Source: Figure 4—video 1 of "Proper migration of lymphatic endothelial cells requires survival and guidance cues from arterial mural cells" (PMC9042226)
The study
The authors image lymphatic endothelial cells (LECs) in the trunk of living, anaesthetised zebrafish embryos. They use cell ablation, drugs and transgenic tools to ask which neighbouring cells and signals affect LEC behaviour as the trunk lymphatic network forms.

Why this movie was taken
It is the untreated control (embryo medium, E3 water) for embryos given AMD3100, an inhibitor of the chemokine receptor Cxcr4. The embryo is Tg(fli1a:GFP);Tg(lyve1b:mCherry): fli1a:GFP is used here to show vessels, and lyve1b marks veins and lymphatics. The frames show magenta and white/grey; the caption does not say which colour is which marker, but white is probably lyve1b and magenta fli1a. It is a single-panel confocal time-lapse, a zoomed-in view of a wider trunk movie (video 2). The caption gives imaging from 51 hours post fertilization. The printed clock, read as hours:minutes:seconds, runs from 00:00:00 to 06:45:00. No scale is given for the movie.

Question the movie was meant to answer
In an untreated embryo, do the LECs change position or shape over these hours, and if so in which direction, how far and how fast?

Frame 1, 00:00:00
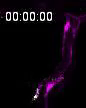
This is the trunk vasculature when the lymphatic network is being assembled from migrating cells. Imaging of this embryo began at 51 hours post fertilization, but the wider movie shows this clip opening four hours in, so the embryo is about 55 hours old. In zebrafish, LEC precursors sprout from the posterior cardinal vein, and many pause at the horizontal myoseptum as parachordal cells. They then leave dorsally or ventrally along arterial intersegmental vessels to build the dorsal lymphatic vessel and thoracic duct [PMC6397306]. Earlier work gives Cxcl12-Cxcr4 signalling a role in this migration [PMC11457512]. AMD3100 blocks Cxcr4, so this untreated embryo sets the baseline.

Here an intersegmental vessel, marked by fli1a, rises through an oblique bend to join what is probably the dorsal longitudinal vessel. Its paired dorsal walls suggest an open lumen, and the two brightest swellings are probably endothelial cell bodies. It is most likely an artery: its wall lacks lyve1b, whereas neighbouring venous vessels in the wider view are strongly positive.

The strongest lyve1b signal lies beside the vessel just dorsal to the horizontal myoseptum, in a small, elongated cell or cell group, probably LECs. In the wider view a parachordal strand at this level shortened toward the vessel over the preceding hours, so this is probably its product. The faint streak across the oblique segment was there hours before, so it is probably background rather than part of this cell. The dorsal stretch has no lyve1b-positive cell yet.

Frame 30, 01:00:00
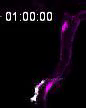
The probable LEC, or short chain of LECs, is lengthening dorsally toward the oblique part of the intersegmental vessel while its ventral end, near the horizontal myoseptum, stays nearly in place. This looks like protrusion more than movement of the whole cell. Within the first 15 minutes the lyve1b-positive strip reaches dorsally along a path where faint signal already lay, so part of that early gain may be brighter signal or a focus change. By 45 minutes the tip has passed that faint region and curved toward the vessel, and it holds near there at one hour. The ventral end broadens, and its slight shift is close to the drift of the vessel itself.

Such elongation would normally come from actin-driven protrusion at the leading tip. Cxcl12 from the vessel could be guiding it, but this control alone cannot show that. The tip has not yet clearly touched the vessel. The blood vessel keeps its paired walls and both bright endothelial swellings, so it probably offers a fairly stable track.

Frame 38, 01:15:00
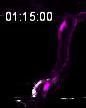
The probable LEC has not clearly advanced in these 15 minutes. Its dorsal tip, the vessel walls and both endothelial swellings all shift the same way by a similar amount, so the embryo or tissue has moved and the cell has been carried along. Relative to the vessel, the tip holds its place, now drawn into a smoother arc that curves toward the oblique segment.

Beyond the tip, the faint lyve1b signal is now concentrated in a brighter spot beside the ventral endothelial swelling, while the farthest specks have faded. This could be a thin protrusion exploring the vessel surface, as migrating LECs commonly do, but one frame cannot separate that from a focus change.

The cell's ventral foot seems to have gone, which could suggest rear retraction. However, the vessel is lost at the same level, and bright streaks and a detached patch appear there, so a twitch during the scan probably displaced this part. Whole-cell migration therefore remains unproven.

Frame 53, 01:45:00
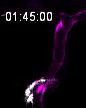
The probable LEC, or short LEC chain, now makes a continuous bridge to the vessel side. The isolated lyve1b spot beside the ventral endothelial swelling brightens by 01:30 and is joined to the strip by 01:45. The spot itself keeps its place relative to that swelling while both drift with the tissue. The gain is therefore mostly a filled gap: a thin protrusion probably thickened as cytoplasm moved into it, although better focus or joining of two cells could look the same. The faint streak across the oblique segment predates this cell, so it gives no sign of an advancing tip.

The ventral foot is back at 01:30, which supports scan displacement rather than rear retraction at 01:15. By 01:45 the ventral part is thicker and kinked into two lobes. The neighbouring endothelial swelling is distorted at about the same level, so tissue movement during the scan is the likeliest cause, ahead of cell body reshaping or two neighbouring cells. The ventral end has not followed the tip dorsally, so there is still no clear whole-cell migration.

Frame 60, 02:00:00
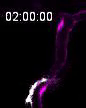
The probable LEC, or short LEC chain, holds its reach along the vessel rather than advancing. Its dorsal tip shifts only about as much as the dorsal vessel walls and endothelial swelling, so tissue drift explains that movement. The tip looks slightly thicker. A pause like this is common in migrating LECs, whose protrusions may probe a surface before the cell body follows.

The two ventral lobes are now one smooth, tapering strip. The vessel beneath the ventral swelling straightens at about the same level, and both it and the LEC foot shift the opposite way from the dorsal vessel, as expected if the kink at 01:45 was scan displacement. A thin lyve1b-positive tail can now be made out below the foot, heading ventrally alongside the vessel. It is still faint, but it suggests that the foot is not the cell's free rear end. The middle of the strip looks fuller, possibly from redistributed cytoplasm. Net migration is still not evident.

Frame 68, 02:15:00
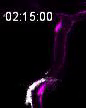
The probable LEC, or short LEC chain, is now connected ventrally as well as probing dorsally. The thin lyve1b-positive tail below its foot reaches the edge of the field at 02:15, and the wider movie shows it meeting another lyve1b-positive strip that lies along the ventral part of the same vessel; the gap between them was dark at the start of this clip. The two may be parts of one cell or two LECs making contact. Either way, the foot marks where the strip bends near the horizontal myoseptum, and is not a trailing edge.

Dorsally, the bright tip shifts by about as much as the neighbouring endothelial swelling, so it has made no clear advance relative to its substrate. Beyond it, a small lyve1b-positive spot appears on the dorsal side of the oblique segment, separate from the strip. It could be part of a fine protrusion whose connection is too dim to see, but a focus change or a fragment of another cell could look the same.

Behind the tip, the narrow, dim stretch seen at 02:00 is now more evenly filled, perhaps by cytoplasm moving into the protrusion. The middle of the strip bows slightly further from the vessel than drift alone would carry it.

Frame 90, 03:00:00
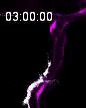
The probable LEC, or short LEC chain, is now extending dorsally past the bend and along the side of the intersegmental vessel. The isolated lyve1b spot grows and nears the old tip by 02:30, becomes a thin strand joined to it by 02:45, and thickens by 03:00, with faint specks ahead. The spot was therefore probably part of an early protrusion, which weakens my focus-change explanation, though the narrow junction still allows a second cell. The new reach is about a quarter of the distance between the two endothelial swellings. Most is gained by 02:45, before the dorsal vessel shifts, so tissue movement cannot explain it.

Actin-driven extension followed by cytoplasmic filling would fit this order. The ventral part narrows from 02:45, perhaps as material moves forward. Its foot stays near its former place and still sends the thin ventral process out of the field. The LEC or chain is therefore lengthening dorsally while remaining connected ventrally.

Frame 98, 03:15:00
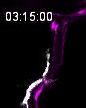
The probable LEC, or short LEC chain, keeps extending dorsally beside the intersegmental vessel, and its front still advances by protruding first and filling in behind. The sparse lyve1b specks ahead of the tip at 03:00 are now a dim but coherent tip, with new specks just beyond it. Behind them, the lumpy strand has become a smooth process, probably as cytoplasm flows into it. The gain is about an eighth of the distance between the two endothelial swellings, several times the shift of the dorsal vessel. That is roughly the pace of the 02:15 to 02:45 advance, so the dorsal outgrowth looks sustained rather than a brief probe.

The junction at the vessel bend stays narrow. It could be a constriction where one cell passes a tissue boundary, or the contact between two LECs. The ventral foot moves only slightly, in step with the nearby vessel, and its thin ventral process persists to the field edge, so the strip keeps its ventral connection while the front climbs.

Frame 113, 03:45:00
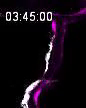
The front of the probable LEC, or short LEC chain, has grown almost to the dorsal endothelial swelling, leaning in until its fine tip meets the vessel wall. The 30-minute gain is about a fifth of the distance between the two swellings for the bright front, and over a quarter for its faint tip, close to the earlier pace and far more than the small tissue shift. A narrow strand and isolated speck lead at 03:30; by 03:45 that strand has thickened, with short side spikes and faint threads ahead, probably filopodia sampling the vessel surface.

Where the 03:15 tip lay, the process now bulges. Cytoplasm or a cell body may be accumulating there, but the bulge has not moved dorsally. The junction at the bend persists at 03:30, then thins to a barely visible thread. That could be a stretched neck, or two LECs separating, so the two-cell reading gains some weight. The ventral part looks lumpier, and the process below its foot has thickened since 03:15, so the ventral side is filling in while the front climbs.

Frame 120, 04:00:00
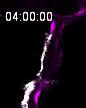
The front of the probable LEC, or short LEC chain, has paused at the dorsal endothelial swelling and filled in behind its leading tip. The fine tip had already reached this level, but its sparse end is now a solid, lyve1b-rich strand meeting the vessel, and the faint threads beside it are stronger. Meanwhile the bulge behind is gone, leaving a slimmer, more even process. Cytoplasm has probably flowed forward, so that bulge looks less like a settled cell body, although a focus change could contribute.

The strip is offset from the vessel near the bend, where the thread has given way to a small knob, a separate speck and a blunt, stepped ventral end. The vessel wall is irregular in the same scan, and a similar step came and went at 01:45, so tissue movement during imaging is the likeliest cause. A neck recoiling or two LECs parting could look alike, but this frame alone is weak evidence for either. Below the foot the lyve1b-positive process is now broad out to the field edge, so the ventral connection is thickening.

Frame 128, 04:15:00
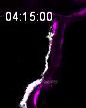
The probable LEC, or short LEC chain, now holds its dorsal reach and branches at the front. The single strand that met the vessel just below the dorsal endothelial swelling has split into several short lyve1b-positive spikes, one touching the vessel and one pointing away. Faint specks continue alongside the swelling. The bright front gains little beyond tissue drift, so these are probably filopodia testing routes, perhaps as the tip nears the dorsal longitudinal vessel.

At the bend, the 04:00 gap has closed: the blunt ventral part tapers dorsally again to meet the thin process through a narrow, dim neck, and the process lies nearer the vessel wall. This quick reversal fits scan displacement at 04:00 and gives no support to a break there. The neck still allows one stretched cell or two touching LECs. The foot shifts only slightly, as the nearby vessel does, and the strip continues ventrally out of the field, so any true rear lies beyond view.

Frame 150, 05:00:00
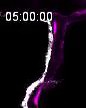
The probable LEC, or short LEC chain, has resumed its dorsal advance and then turned part of its front away from the vessel. By 04:30 the spikes of 04:15 are replaced by a single strand running beside the dorsal endothelial swelling where faint specks lay, so one exploratory route was probably stabilised and filled. By 04:45 the front reaches the swelling's dorsal end and sends out a thin lateral branch, which persists at 05:00. The visible gain is about a sixth of the distance between the two swellings, nearly all by 04:45. The wider view, without a clock here, shows no further dorsal tip, so the climb has stopped just below the dorsal longitudinal vessel.

From 04:45 the process behind the front thickens, and a new bulge forms just below the swelling by 05:00. The neck at the bend fills. This fits cytoplasm moving forward through one stretched cell, weakening the idea of two LECs separating, though two touching cells remain possible. The foot shifts only slightly, much as the vessel does, and the lyve1b-positive strip still continues ventrally beyond the field.

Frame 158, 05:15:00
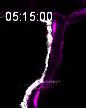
The probable LEC, or short LEC chain, is consolidating its front rather than gaining dorsal reach. The lateral branch first seen at 04:45 now has a broad, solid lyve1b-positive base, so it is outlasting the brief spikes of 04:15 and is probably being stabilised as a route away from the vessel. The wider view, where the clock does not cover it, shows that the branch is still short and has barely lengthened since 05:00. The faint streak beyond the clock belongs to lyve1b-positive tissue of the neighbouring segment.

Behind the front, the bulge below the dorsal endothelial swelling becomes larger and more continuous, while the lumpy stretch just ventral to it thins to a slender thread. This pairing fits cytoplasm, perhaps with a nucleus, moving forward. Without a nuclear marker, and given that the 03:45 bulge dispersed, cell body arrival remains unproven. The bulge itself has not moved dorsally relative to the swelling.

The ventral part stays thick up to the bend, and its foot shifts only as much as the nearby vessel. The strip still runs out of the field ventrally, so this frame cannot show whether any rear is moving.

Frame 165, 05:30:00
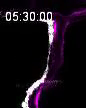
The probable LEC, or short LEC chain, is gathering its bulk at the front. The bulge below the dorsal endothelial swelling has merged into a broad lyve1b-positive mass lying beside the swelling, and the process just behind has drained to a faint thread. The mass's centre shifts dorsally while the vessel does not, so drift cannot explain it. This is the clearest sign yet of contents moving forward, perhaps including the nucleus, although the ventral part does not slim to match. The front also presses closer to the vessel wall. The lateral branch persists and lengthens slightly, and the wider view shows no further dorsal tip behind the clock.

The thinnest stretch was just dorsal to the bend at 05:15 and now lies midway along the dorsal vessel, while the thick ventral part reaches past the bend. That argues against my earlier idea of a fixed constriction at a tissue boundary. One cell stretched between two masses, or a leading LEC with a follower extending behind it, both remain possible. The foot shifts only as the nearby vessel does, and the strip continues ventrally beyond the field.

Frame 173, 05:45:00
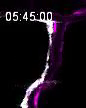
The leading part of the probable LEC, or short LEC chain, is drawing its rear up toward a front that now spreads both ways. The ventral edge of the lyve1b-positive mass moves dorsally by about an eighth of the distance between the two endothelial swellings, while the neighbouring swelling barely moves. The front gains no visible dorsal reach, so this is compaction, probably actomyosin contraction pushing cytoplasm, perhaps with the nucleus, forward.

The lateral branch is slimmer and traceable further under the clock, and a new faint spike crosses the vessel the opposite way. In other embryos, LECs reaching this level turn along the trunk to build the dorsal longitudinal lymphatic vessel, which would fit this T-shaped front, but the spike may be a transient filopodium.

The trailing thread refills into uneven beads with a narrow break midway, so it had not simply drained. A stretched tether or the contact between two LECs remains possible. The ventral foot still follows only the vessel's drift.

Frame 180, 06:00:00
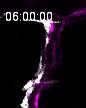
The front of the probable LEC, or short LEC chain, keeps its T shape and strengthens both arms instead of climbing further. The spike crossing the vessel, which I thought might be transient, is brighter and reaches slightly further past the dorsal endothelial swelling, so it is outlasting a brief probe. The opposite branch can also be traced further under the clock, by more than the tissue shift. The lyve1b-positive mass narrows to a wedge beneath these arms, perhaps as cytoplasm enters them. This better supports a turn along the trunk, though the destination is unproven.

The mass moves sideways with the swelling and barely shifts dorsally, so the compaction seen at 05:45 has slowed. The trailing thread is faint midway, which still allows a stretched tether or two LECs. Near the bend, the stepped ventral part and doubled strands probably reflect tissue movement during the scan, since the vessel walls shift unevenly too; they are not evidence of the cell breaking. The ventral foot remains in place.

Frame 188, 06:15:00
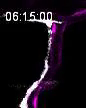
The front of the probable LEC, or short LEC chain, is now moving its bulk into the two arms, so the turn along the trunk looks more committed. The arm crossing the vessel turns from a faint spike into a solid lyve1b-positive process, though its tip moves only about as far as the dorsal endothelial swelling, so it has thickened rather than lengthened. The opposite arm also thickens and lengthens slightly, since its tip under the clock moves against the tissue shift. Meanwhile the wedge shrinks toward the junction from its ventral side, which fits cytoplasm flowing into the arms; whether the nucleus is there remains unknown.

The bright bead behind the front disperses into a beaded thread, probably a thin tether or the contact between two LECs. The ventral part is again one smooth strip, supporting scan displacement at 06:00. Its foot follows the nearby vessel while the strip continues ventrally out of the field, so the chain stays connected as its front spreads.

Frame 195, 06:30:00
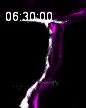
The front of the probable LEC, or short LEC chain, is now lengthening along the trunk in both directions, so the turn has become real outgrowth and not just thickening. The arm crossing the vessel sends a sparse, forked lyve1b-positive tip past the far vessel wall, gaining roughly a tenth of the distance between the two endothelial swellings. The dorsal vessel hardly shifts. This tip runs close beneath the probable dorsal longitudinal vessel, which may serve as a track. The opposite arm thickens and gains a similar length under the clock, and the wider view shows a fine side spike rising from it dorsally.

The wedge shrinks and leans toward this opposite arm, against the small drift of the swelling, which fits cytoplasm still entering the arms. Its link to the trailing thread is now very thin, which could mean a stretched tether or two LECs parting. The thread itself refills in its dorsal half while the ventral part slims near the bend, perhaps as material moves dorsally. The strip still continues ventrally past its foot and out of the field.

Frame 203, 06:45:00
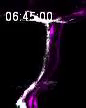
The front of the probable LEC, or short LEC chain, keeps growing along the trunk on one side and forks on the other. The arm crossing the vessel gains roughly a fifteenth of the distance between the two endothelial swellings while the vessel drifts the opposite way, and it now splits into several fine prongs, probably filopodia. The opposite arm does not reach further. In the wider view its straight tip becomes thin and broken, while a second, stronger prong rises dorsally where only a fine spike was seen at 06:30. That arm is probably choosing a new, more dorsal path.

The link beneath the junction, almost broken at 06:30, has refilled, so that thinning was not two LECs parting there. The process is now sparsest midway, so the weak point keeps moving, as expected if cytoplasm is redistributing along a stretched tether, though two touching cells remain possible. The foot moves sideways about as far as the nearby vessel.

Overall, this control shows steady dorsal outgrowth from about 02:15 to 04:45, then a turn along the trunk, while the strip stays connected ventrally beyond the field. With no scale, absolute speed cannot be given.

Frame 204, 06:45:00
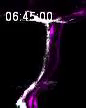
The probable LEC, or short LEC chain, shows no change here, and no biological time has passed: the clock still reads 06:45:00, and the arms, sparse middle stretch and ventral part are the same in every detail. This is the last time point repeated, so it cannot be read as a pause in outgrowth, and it adds nothing on whether the arms are still growing or whether one stretched cell or two touching LECs are present.

The recording therefore ends with the front spread along the trunk near the probable dorsal longitudinal vessel, still linked by a thin lyve1b-positive process to a ventral part that continues beyond the field. Rear release, division or joining with neighbouring LECs cannot be judged from this clip.

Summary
In zebrafish, LECs leave the horizontal myoseptum and migrate along arterial intersegmental vessels [PMC6397306], with a role for Cxcl12-Cxcr4 signalling [PMC11457512]. The wider movie of this embryo places the clip four hours into imaging, at about 55 hours post fertilization. It shows lyve1b in the cardinal vein and venous vessels but not in this vessel, which is probably an artery. A probable LEC, or short LEC chain, starts beside it just dorsal to the horizontal myoseptum, where a parachordal strand had shortened toward the vessel. By 01:45 it has lengthened to the vessel bend, where it mostly holds until 02:15. Meanwhile a thin ventral process leaves the field and meets another lyve1b strip along the same vessel, then thickens by 04:00. The front then grows dorsally until about 04:45, with brief pauses, as fine protrusions lead and thicken behind the tip. This fits actin-driven extension followed by cytoplasmic filling. The front then branches, gathers bulk by 05:30, and spreads along the trunk as two arms by 06:45.

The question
Yes, partly answered: the LEC or LEC chain changes shape and extends its front dorsally, then along the trunk in both directions. Between 02:15 and 04:15 the tip climbs about seven-tenths of the distance between the two endothelial swellings, roughly a third of that distance per hour and far beyond tissue drift. From 05:30 to 06:30 the longer arm gains nearly a quarter of it. Whole-cell displacement during the clip is not shown: no nucleus is marked, and the strip continues ventrally beyond the field, so its foot is not a rear edge. Without a scale, absolute distance and speed cannot be given. In the companion AMD3100 clip, which starts later in imaging, a lyve1b process also climbs to the dorsal level while its parachordal strand persists. One embryo of each therefore cannot show how much Cxcr4 matters.

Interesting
1. The front stops climbing and splits into two arms just below the probable dorsal longitudinal vessel (04:45 to 06:45), perhaps following local cues. I am confident of the branching, not its cause. In the wider movie, one arm appears to meet the neighbouring segment's lyve1b signal about half an hour after the clip ends. Ablating the dorsal vessel locally while tracking LECs would test its role.

2. The lyve1b-positive area grows severalfold until about 04:45, then levels off, and the thinnest point of the process moves and refills. The ventral strip that joins it makes a second LEC plausible, but one cell may be spreading or making more reporter; focus could contribute. Nuclear and membrane markers, with photoconversion of one cell, would separate these.

3. The faint streak crossing the vessel at the bend is probably not an LEC protrusion. It is about as bright four hours before the clip, when the parachordal strand was still apart from it, and similar streaks appear in the AMD3100 embryo. Autofluorescence or another tissue is likelier. Imaging embryos without the reporters would test this.

